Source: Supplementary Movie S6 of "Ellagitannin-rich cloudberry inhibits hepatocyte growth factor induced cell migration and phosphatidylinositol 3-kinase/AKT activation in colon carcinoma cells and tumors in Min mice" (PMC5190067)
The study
The authors use human colon carcinoma cell lines HT29 and HCA7, in scattering and scratch wound assays, to test how an ellagitannin-rich cloudberry extract affects cell movement and signalling through Met, the HGF receptor.

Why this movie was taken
It is most likely the HGF-only condition (40 ng/mL, no cloudberry extract), to be compared with extract-treated cells. A confluent monolayer, probably HCA7 (possibly HT29), on fibronectin-coated plastic was scratched with a 10 µL pipette tip, rinsed and filmed in growth medium at 37°C. Single panel, phase contrast, 20x objective, no fluorescent marker. The cell-free band across the first frame is the scratch, with monolayer above and below. Images were taken every 5 min for about 16 h; 190 frames. No clock or scale bar is visible in the frames supplied.

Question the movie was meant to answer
How do the wound edges, the cells and the wound area behave over time after scratching in the presence of HGF?

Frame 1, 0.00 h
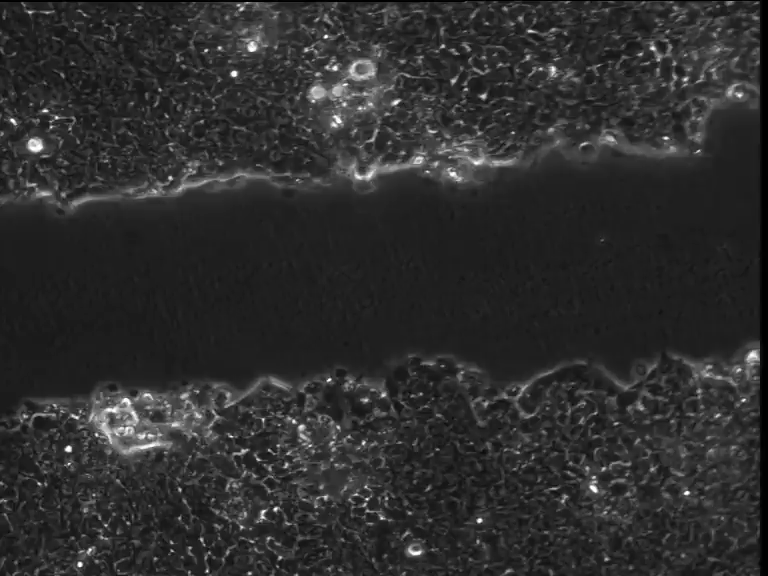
The system is a sheet of human colon carcinoma cells, probably HCA7, on fibronectin. In such epithelial sheets, E-cadherin junctions couple neighbours and integrins grip the matrix. Scratching removes a strip of cells, giving the survivors a free edge, and border cells typically respond by extending Rac- and Arp2/3-driven lamellipodia while pulling on the cells behind. HGF, presumably present here, activates the receptor tyrosine kinase Met; in other epithelia, Met signalling through Ras–ERK and PI3K promotes protrusion, matrix adhesion turnover and, if junctions loosen enough, scattering. The movie tests how fast the edges advance, and whether cells close the wound as a connected sheet or break away singly.

At the start the monolayer is freshly injured and has not visibly begun to migrate. Tightly packed cells with bright borders fill both sides, while the gap is essentially bare. Neither margin shows broad, thin lamellipodia. The upper margin is fairly straight with a bright rim, probably where the sheet was cut and lifted or rolled back; phase halo adds to that brightness. The lower margin is ragged, with fold-like ridges and a heap of bright, disordered material, likely cells damaged or piled up by the tip. The few round, bright cells within the sheet could be mitotic, dying or loosely attached; one frame cannot distinguish these.

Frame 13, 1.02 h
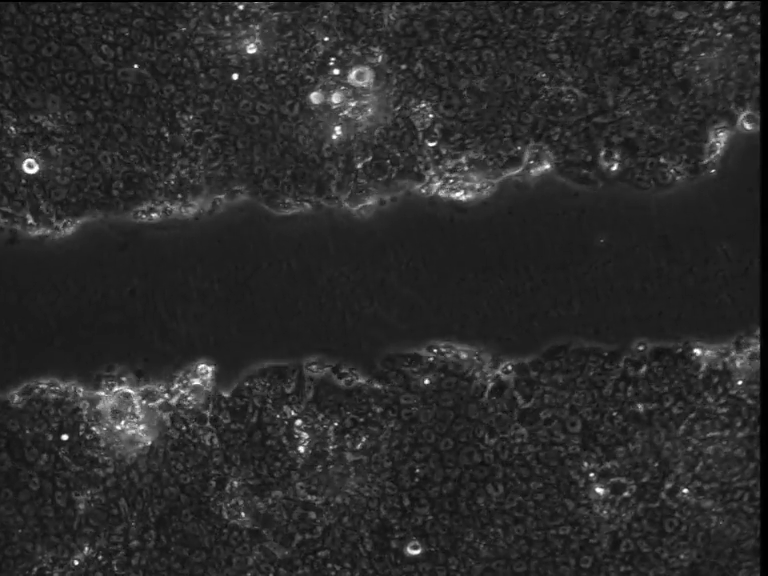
Both wound edges are already advancing as connected sheets, with no long lag, and the gap has narrowed by roughly a fifth. A speck on the bare substrate stays put, so this is cell movement rather than stage drift. A round cell a short way behind the upper edge is carried toward the wound, while those deeper in the sheet shift less, so the displacement fades with distance from the edge. This fits border cells protruding and pulling on neighbours through intact junctions, or compressed cells spreading into the new space. The movie cannot separate these, or isolate HGF's share. No cell detaches into the gap.

The injured margins are also being remodelled: folds along the lower edge flatten into smoother, low arcs, probably as lifted cells reattach and spread, while the damaged heap compacts and persists. The sheet's bright borders fade within about half an hour, probably because cells relax and flatten after rinsing, though a focus change could contribute.

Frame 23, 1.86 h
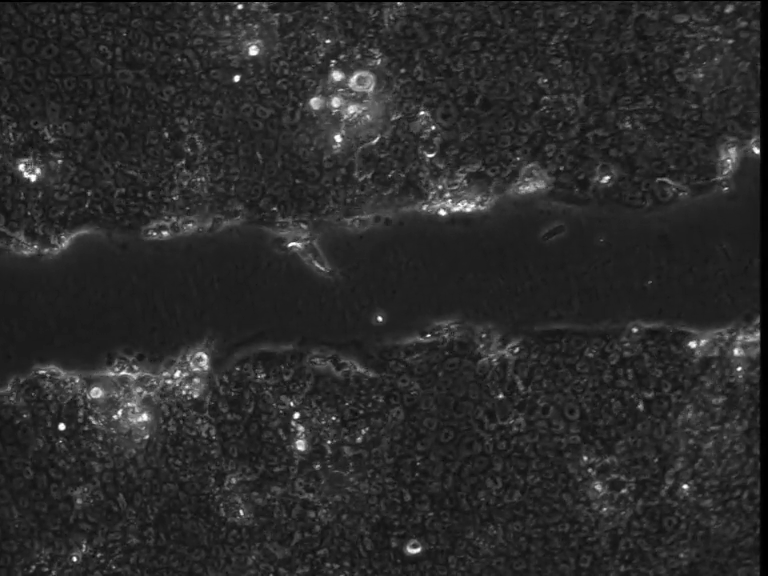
Both sheets keep advancing at about their earlier pace: the gap loses roughly another fifth of its width while a speck on the bare substrate stays put. The upper and lower margins contribute comparably and stay continuous, so border cells are still moving as a coupled front. Met signalling has not produced visible scattering here. Any HGF effect is more likely on protrusion and adhesion turnover, though this movie alone cannot show that.

The isolated bodies now in the wound are probably detached fragments, not migrating cells. One crosses most of the gap within about five minutes, far too fast for crawling, then settles, and the upper front reaches it. A small bright body resting on the lower sheet likewise comes loose and ends up in the gap.

Behind the upper edge, a round bright cell breaks into a cluster of small bright bodies between 1.44 and 1.61 h. This suggests apoptotic blebbing rather than division, but without a death marker it remains a guess.

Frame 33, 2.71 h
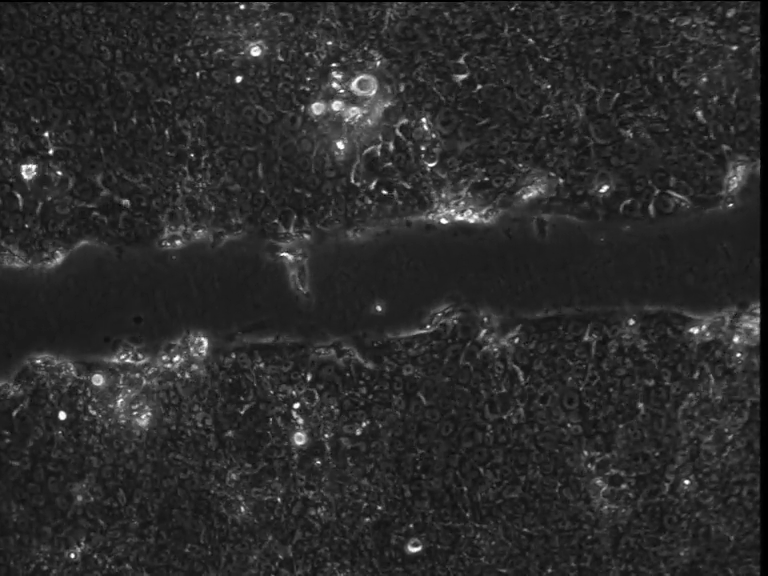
Both fronts remain continuous but now close the gap more slowly, at about two thirds of their pace during the first two hours. The gap loses another fifth of its width, and no cells visibly scatter into it. Round bodies just behind the lower edge travel nearly as far as the front, while those deep in either sheet hardly move. This supports mechanical coupling. The slowing would fit crowded cells using up their early room to spread, although pulling by border cells remains possible and the two are indistinguishable here.

The small bright body that came loose from the lower sheet now shifts away from it by about as much as that edge advances. It was probably displaced passively.

Between about 2.1 and 2.5 h, short curved bright lines begin to multiply along cells behind both fronts and persist. They are probably ruffling or lifted cell borders as neighbours rearrange, plausibly encouraged by Met signalling, though a focus change could contribute. The upper front incorporates or overtakes one elongated fragment. The wedge projecting from that front, which swings on its base, is the fragment that drifted across the wound and lodged there, so it is not a leader cell.

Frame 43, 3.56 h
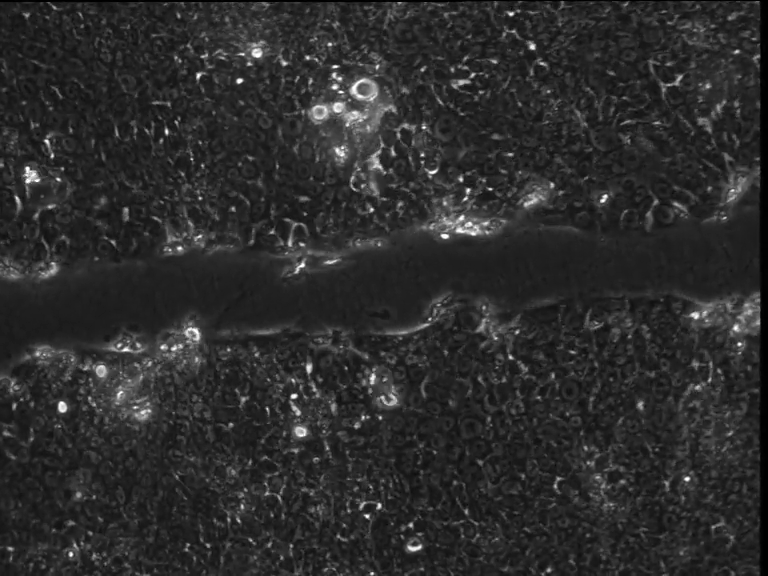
Both sheets continue to close the wound as unbroken fronts at about the pace of the last hour, narrowing the gap by roughly another fifth. No cell visibly scatters into it. Round bodies behind the lower edge move nearly as far as the front, while the deepest barely shift, so motion still fades into the sheet as expected for coupled or spreading cells.

The small bright body in the wound crosses to the upper front within about 15 minutes, much too fast for crawling, so it is loose material. Over the same minutes the lodged fragment that had projected into the gap folds back against the upper margin and stays there, apparently stuck to the border cells. A bright clump passes over the lower sheet toward the wound between about 3.4 and 3.56 h, also too fast for crawling, and is probably floating dead or detached cells.

By 3.56 h bright lines between cells are more numerous, even deep in both sheets. Cells may be ruffling or loosening their borders, perhaps under Met signalling, but junctions hold at the front; a focus change could contribute.

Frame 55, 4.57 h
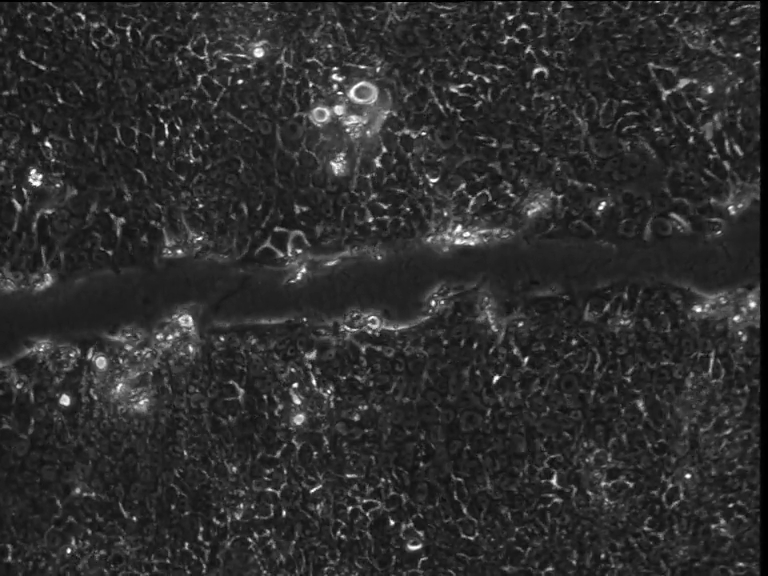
The two sheets keep closing the wound as coupled fronts, narrowing the gap by roughly a quarter, but they are slowing: the edges now advance at about half their pace in the first two hours, and the cells just behind them slow too. Because opposing cells have not yet met, contact cannot be the cause; crowding that has eased, or fading Met stimulation, are guesses. A round body well behind the lower edge travels about as far as that edge, a cluster behind the upper edge moves only about a third as far as its front, and the deepest bodies barely move. Cells many rows back therefore take part, pulled through junctions or spreading.

Bright borders strengthen and join into a partial polygonal network deep in both sheets. Neighbours may be lifting, ruffling or partly separating at their contacts, plausibly under Met signalling. Loosening has not become scattering: no cell crawls free. A slow focus change remains possible.

The drifting clump proves to be two round bodies, which reach the lower margin by 3.64 h, slide along it and lodge there by about 4.06 h, confirming loose cells, probably dead or dying. The refolded fragment rides forward with the upper front, so it is stuck to it.

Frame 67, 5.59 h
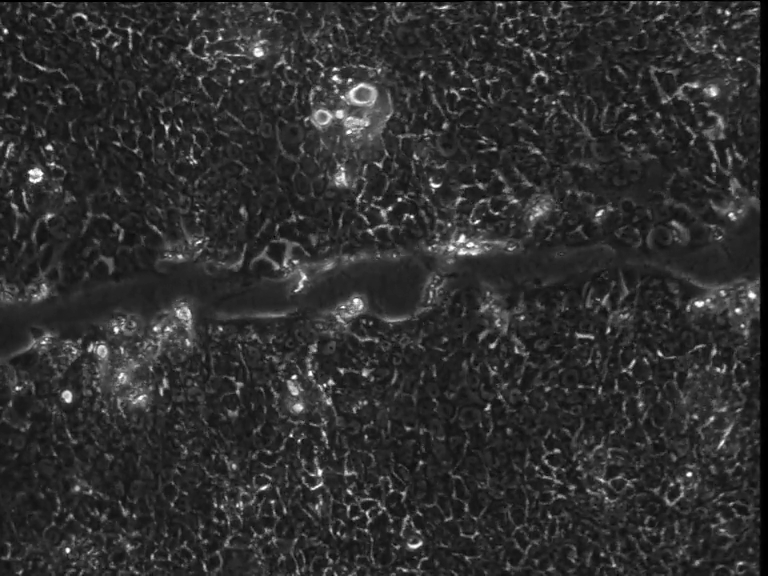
The sheets are still closing the wound collectively, but the fronts are now uneven. The gap has lost roughly another quarter to a third of its width. A lower-margin projection carrying beaded fragments comes close to the upper front, and the sheets also nearly meet farther along, without clear fusion. Between this projection and the lodged round bodies, the lower front holds a concave, bright-rimmed arc that makes no net advance while its neighbours move on. Its cells may be held by an actomyosin cable, or less able to spread; phase contrast cannot tell.

Bodies behind the lower edge move about as far as the slower parts of that front, while the deepest barely move, supporting continued coupling. The bright border network becomes more complete on both sides. Even if Met signalling is loosening or ruffling contacts, no cell scatters. A focus change remains possible.

Of the two round bodies that drifted in and lodged at the lower margin, one brightens, then at about 5.3–5.5 h becomes irregular and merges with the other into a beaded clump. This suggests a detached cell breaking up, though without a death marker it is a guess. Other bright bodies cross the wound within minutes, consistent with floating debris.

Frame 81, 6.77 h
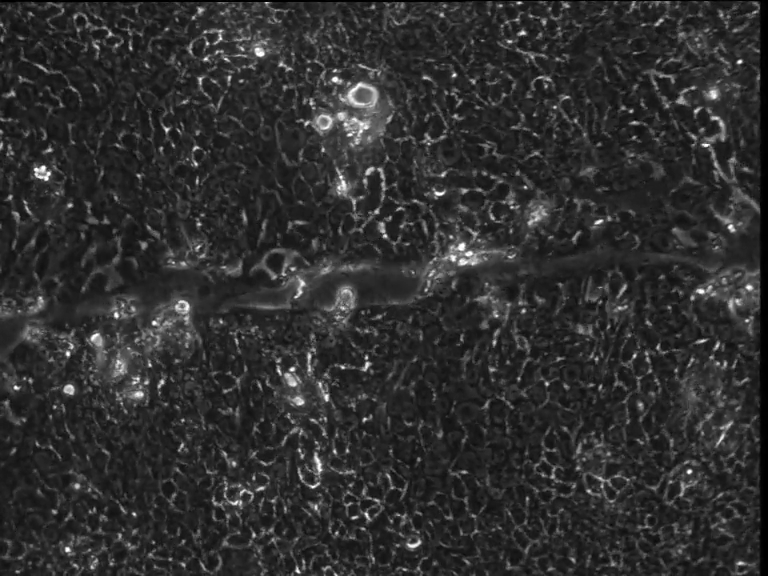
The two sheets have begun to meet, so closure is changing from advance across open substrate to contact between opposing cells. The beaded projection of the lower sheet reaches the upper front at about 6.0–6.2 h and stays joined to it, partitioning the wound. In other epithelia, such contact stops protrusion and lets new E-cadherin junctions form; here, junction formation is unproven, since the projection carries debris and a dark seam remains elsewhere.

The concave arc beside the projection now advances faster than the rest of the lower front and nearly flattens, so its cells were delayed rather than permanently held. Crawling border cells or a contracting actomyosin cable could both do this. Overall the gap loses nearly half of its remaining width, leaving roughly a tenth of the original wound. Bodies behind the lower edge still follow it while the deepest barely move, so the sheet remains coupled, with no visible scattering.

The clump of lodged cells on the lower margin tilts upright into the gap, probably passively. Behind the upper front, bright borders join into a persistent elongated loop, perhaps outlining lifted or rearranging cells.

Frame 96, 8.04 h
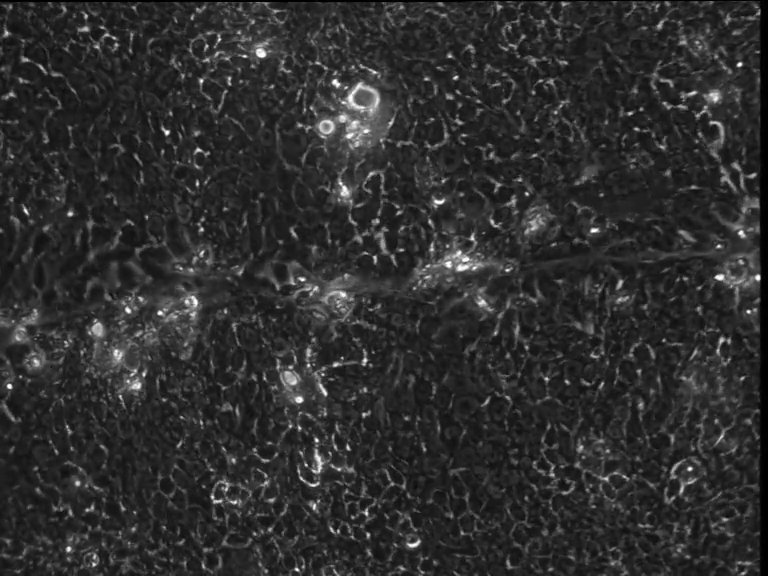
The opposing sheets are now meeting along most of the wound, reducing it to a narrow seam by 8.04 h. The compartments partitioned earlier shrink, and the bright rim along the lower arc fades as the fronts meet, probably because the raised free edge flattens. Closure combines spread along contact points with continued advance from both sides. E-cadherin junctions may be forming, but the persistent pale or dark line shows only apposition, not fusion.

On the upper margin, some border cells look larger and flatter than those behind, consistent with spreading over substrate. The cells of both sheets still move toward the seam at similar rates, now only about a quarter of the early pace, while the deepest hardly shift, so coupling persists on both sides. The bright bodies over the middle of the lower sheet barely move; the cells beneath them keep going, so these bodies are probably only loosely attached. No cell scatters.

The upright clump is caught between the fronts. Over the upper sheet, the bead-like remains of the round cell that broke up at about 1.5 h disappear between 7.37 and 7.45 h. The neighbouring cells close the site without a hole, so the dead cell had probably been pushed out onto the sheet and was washed off.

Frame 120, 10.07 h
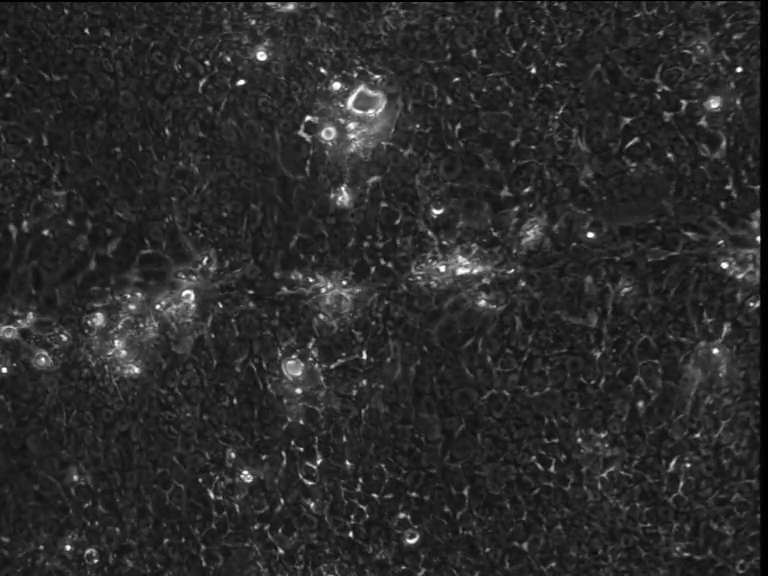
The two sheets complete closure along most of the wound and begin to behave as one layer. The narrow seam breaks up from about 8.7 h, and by 10.07 h cell outlines run across much of it, leaving thin strands and trapped debris. New E-cadherin junctions probably join the fronts, but phase contrast shows only apposition.

Both sheets still drift toward the seam, slowly and at similar rates. Cells many rows back now move as fast as those beside the seam, whereas in the open wound the front cells were much the fastest. The tissue behind is therefore catching up and no longer being stretched; residual tension or continued spreading could drive it.

The bright border network fades, especially after about 9.4 h and across the upper sheet, with patches persisting deep in the lower one. Contacts may flatten or tighten once the free edge disappears, but rounded internal outlines become clearer, so a focus change may contribute. No cell scatters.

Deep in the lower sheet, a hazy body rises out of the layer between about 9.4 and 9.7 h and condenses by 9.9 h into a compact cluster of small bright bodies. This sequence suggests a cell being extruded and fragmenting, probably by apoptosis, though no marker confirms it.

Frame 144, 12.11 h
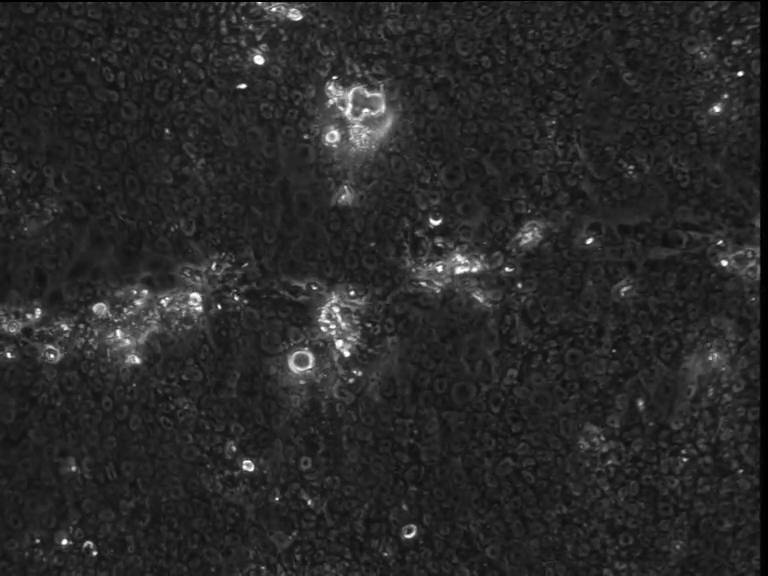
The healed sheet has no open wound, yet its cells keep converging on the seam, and no more slowly than in the preceding two hours. Both sides do so at similar rates. The pattern has reversed: cells beside the seam have almost halted, while cells many rows behind now move fastest and even the deepest speed up slightly. Opposing fronts probably block one another while cells behind still press in, so tissue stretched during closure is packed together again. In HGF-treated mammary carcinoma wounds, front cells likewise halt at closure while distant cells decelerate only gradually (PMC3435317). No cell scatters, so any Met signalling has not visibly broken up the sheet.

The remaining bright borders disappear from both sheets by about 11.1 h, even deep in the lower one, while ring-like internal outlines, probably nuclei, show across the field as they did at 1–2 h. Contacts may have flattened, perhaps as Met signalling waned, but so uniform a change favours a focus or cell-height explanation.

Beside the seam, a faint ring gives way between 10.75 and 11.43 h to a dense, persistent cluster of beaded bodies. Cells here are probably dying and being extruded, though trapped debris could also collapse. In the upper sheet, a large bright-rimmed structure becomes lobed, perhaps a remodelling dome or dying cells.

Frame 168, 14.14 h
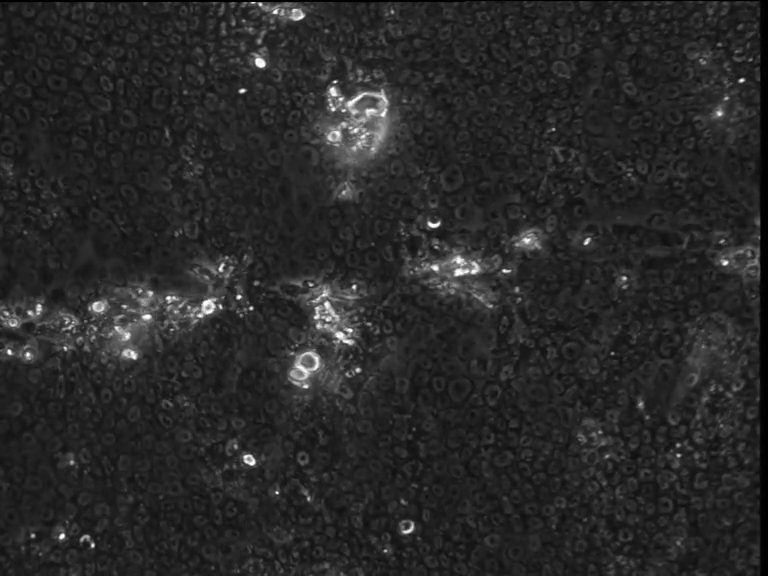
The closed sheet remains intact and is still slowly relaxing. Cells on both sides creep toward the seam at comparable rates, somewhat more slowly than before, and the movement still comes from rows well behind it while cells at the seam hardly shift. The lower side of the debris heap again moves up. Residual tension or continued spreading still fits, and no cell scatters, so presumed HGF–Met stimulation has not broken up the monolayer.

A large round cell or body just below the seam stays a single ring until 13.12 h, when its lower rim dents, and by 13.21 h it is two adjoining, somewhat unequal rings that persist. The change is complete within one five-minute interval, with no gradual furrow, and the pair does not respread by 14.14 h. Both points make cytokinesis unlikely. A dying cell splitting, a swollen blister dividing, or a second cell already lying against it and slipping clear would fit better.

The beaded cluster narrows, consistent with dying cells being compacted or extruded. In the upper sheet, the lobed structure loses its lower lobe, leaving a flatter ring above granular material. This favours partial collapse of a dome or dying cells over a stable structure.

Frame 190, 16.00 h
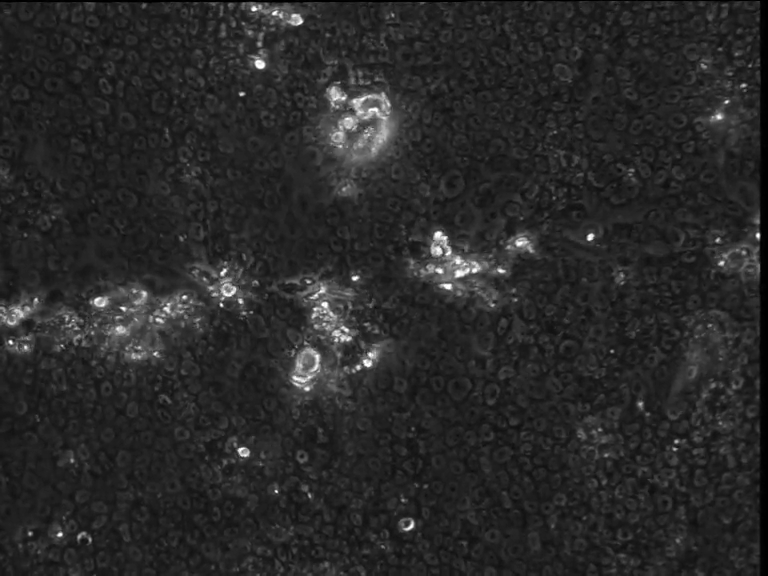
The sheet stays closed and its movement is dying away, while loose or dying cells along the seam keep remodelling. Both sides still creep toward the seam, equally and at about half the pace of the preceding two hours, consistent with fading residual tension. No cell visibly scatters.

The paired round bodies below the seam do not separate or respread: the smaller flattens into a crescent against the larger, which becomes oval. This weakens the cytokinesis reading further and favours dying or loosely attached cells. Bright beads gather beside them by 16.00 h. Just above the seam, a round body with a crescent-shaped bright rim slides toward the debris from about 15.0 h; at 15.15 h a large bright ring stands around it, and by 15.41 h that ring has broken into lobes that compact. Rounding up followed within about 15 minutes by fragmentation suggests apoptosis or extrusion, and resembles the round cell that broke up at about 1.5 h. A ring-like cell moves along the seam out of the debris heap, crawling or carried.

Overall, the presumed HGF-treated cells healed the wound as coupled sheets; without an untreated control, HGF's contribution remains unknown.

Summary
Colon carcinoma cells, very probably HCA7, closed the scratch as two connected sheets. In such epithelia, border cells protrude and grip fibronectin while E-cadherin junctions transmit pull to cells behind; Met signalling can increase protrusion and adhesion turnover. Those molecules are not visible here, but the movements fit coupled migration, with spreading of crowded cells a possible contributor.

Both fronts were moving by 1.02 h and had covered about half the gap by 2.71 h. Closure ran at about a fifth of the original width per hour until 1.86 h, slowed to about half that by 4.57 h, and left roughly a fifth of the gap at 5.59 h, before the sheets broadly met. The fronts became uneven, first joined through a debris-carrying projection at about 6.0–6.2 h, and left a narrow seam by 8.04 h. By 10.07 h cell outlines crossed most of it. Bright borders between cells strengthened from about 2.1 h, were strongest at about 6–7 h, then faded by about 11 h. After closure, cells at the seam nearly halted while rows behind kept creeping in from both sides, slowing only after about 14 h. Loose, probably dying cells clustered along the seam.

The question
This movie partly answers the question. It clearly shows the wound's behaviour: both edges advance promptly, the upper slightly faster at first (0.00–2.71 h), remain continuous but become uneven (5.59 h), and close the wound by about 10 h. Cells behind the front follow it, and no cell visibly scatters into the gap. The 16.00 h frame shows an intact sheet with persistent debris and probable dying cells at the seam.

It does not show what HGF contributes: there is no untreated comparison, and phase contrast reports neither Met activity nor junctions. Companion movies help a little. In the one that appears to be HGF-treated HT29, single cells leave the edge, unlike here, which supports HCA7. In the one that appears to be cloudberry-treated HCA7, the wound closes at the same pace until about 1.9 h, then more slowly, with about a fifth still open at 10 h. That is one wound each, so a treatment effect is only suggested. Proliferation cannot be excluded as a contributor.

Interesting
1. Closure slows before contact: about half the gap closes in 2.7 h, but only another 30% or so in the next 2.9 h. Early relief of crowding may run out, or HGF signalling may decline. The slowing is fairly certain, its cause is not. The apparent extract-treated wound shares the fast first phase and differs only afterwards, so the first phase may depend less on Met. Test by varying cell density, replenishing HGF, inhibiting Met and following phospho-Met and ERK activity.

2. The motion pattern reverses at closure. In the open wound the front cells are fastest; from 10 to 14 h cells at the seam nearly stop while cells many rows back move fastest on both sides. HGF-treated mammary carcinoma sheets do something similar, whereas untreated ones slow everywhere at once (PMC3435317), so this could be a trace of Met signalling, or simple re-packing of stretched tissue. The pattern is fairly certain, the cause is not. Test with the same tracking in untreated and Met-inhibited wounds, plus traction measurements.

3. A bright-rimmed structure in the upper sheet enlarges, becomes lobed and partly collapses by 16.00 h. It could be a fluid-filled dome, which HCA7 cells are reported to form (Kirkland 1985, cited in PMC2363033), or a dying cluster. Confidence is low. Test with confocal z-stacks, tight-junction staining, a caspase reporter and ion-transport inhibitors.

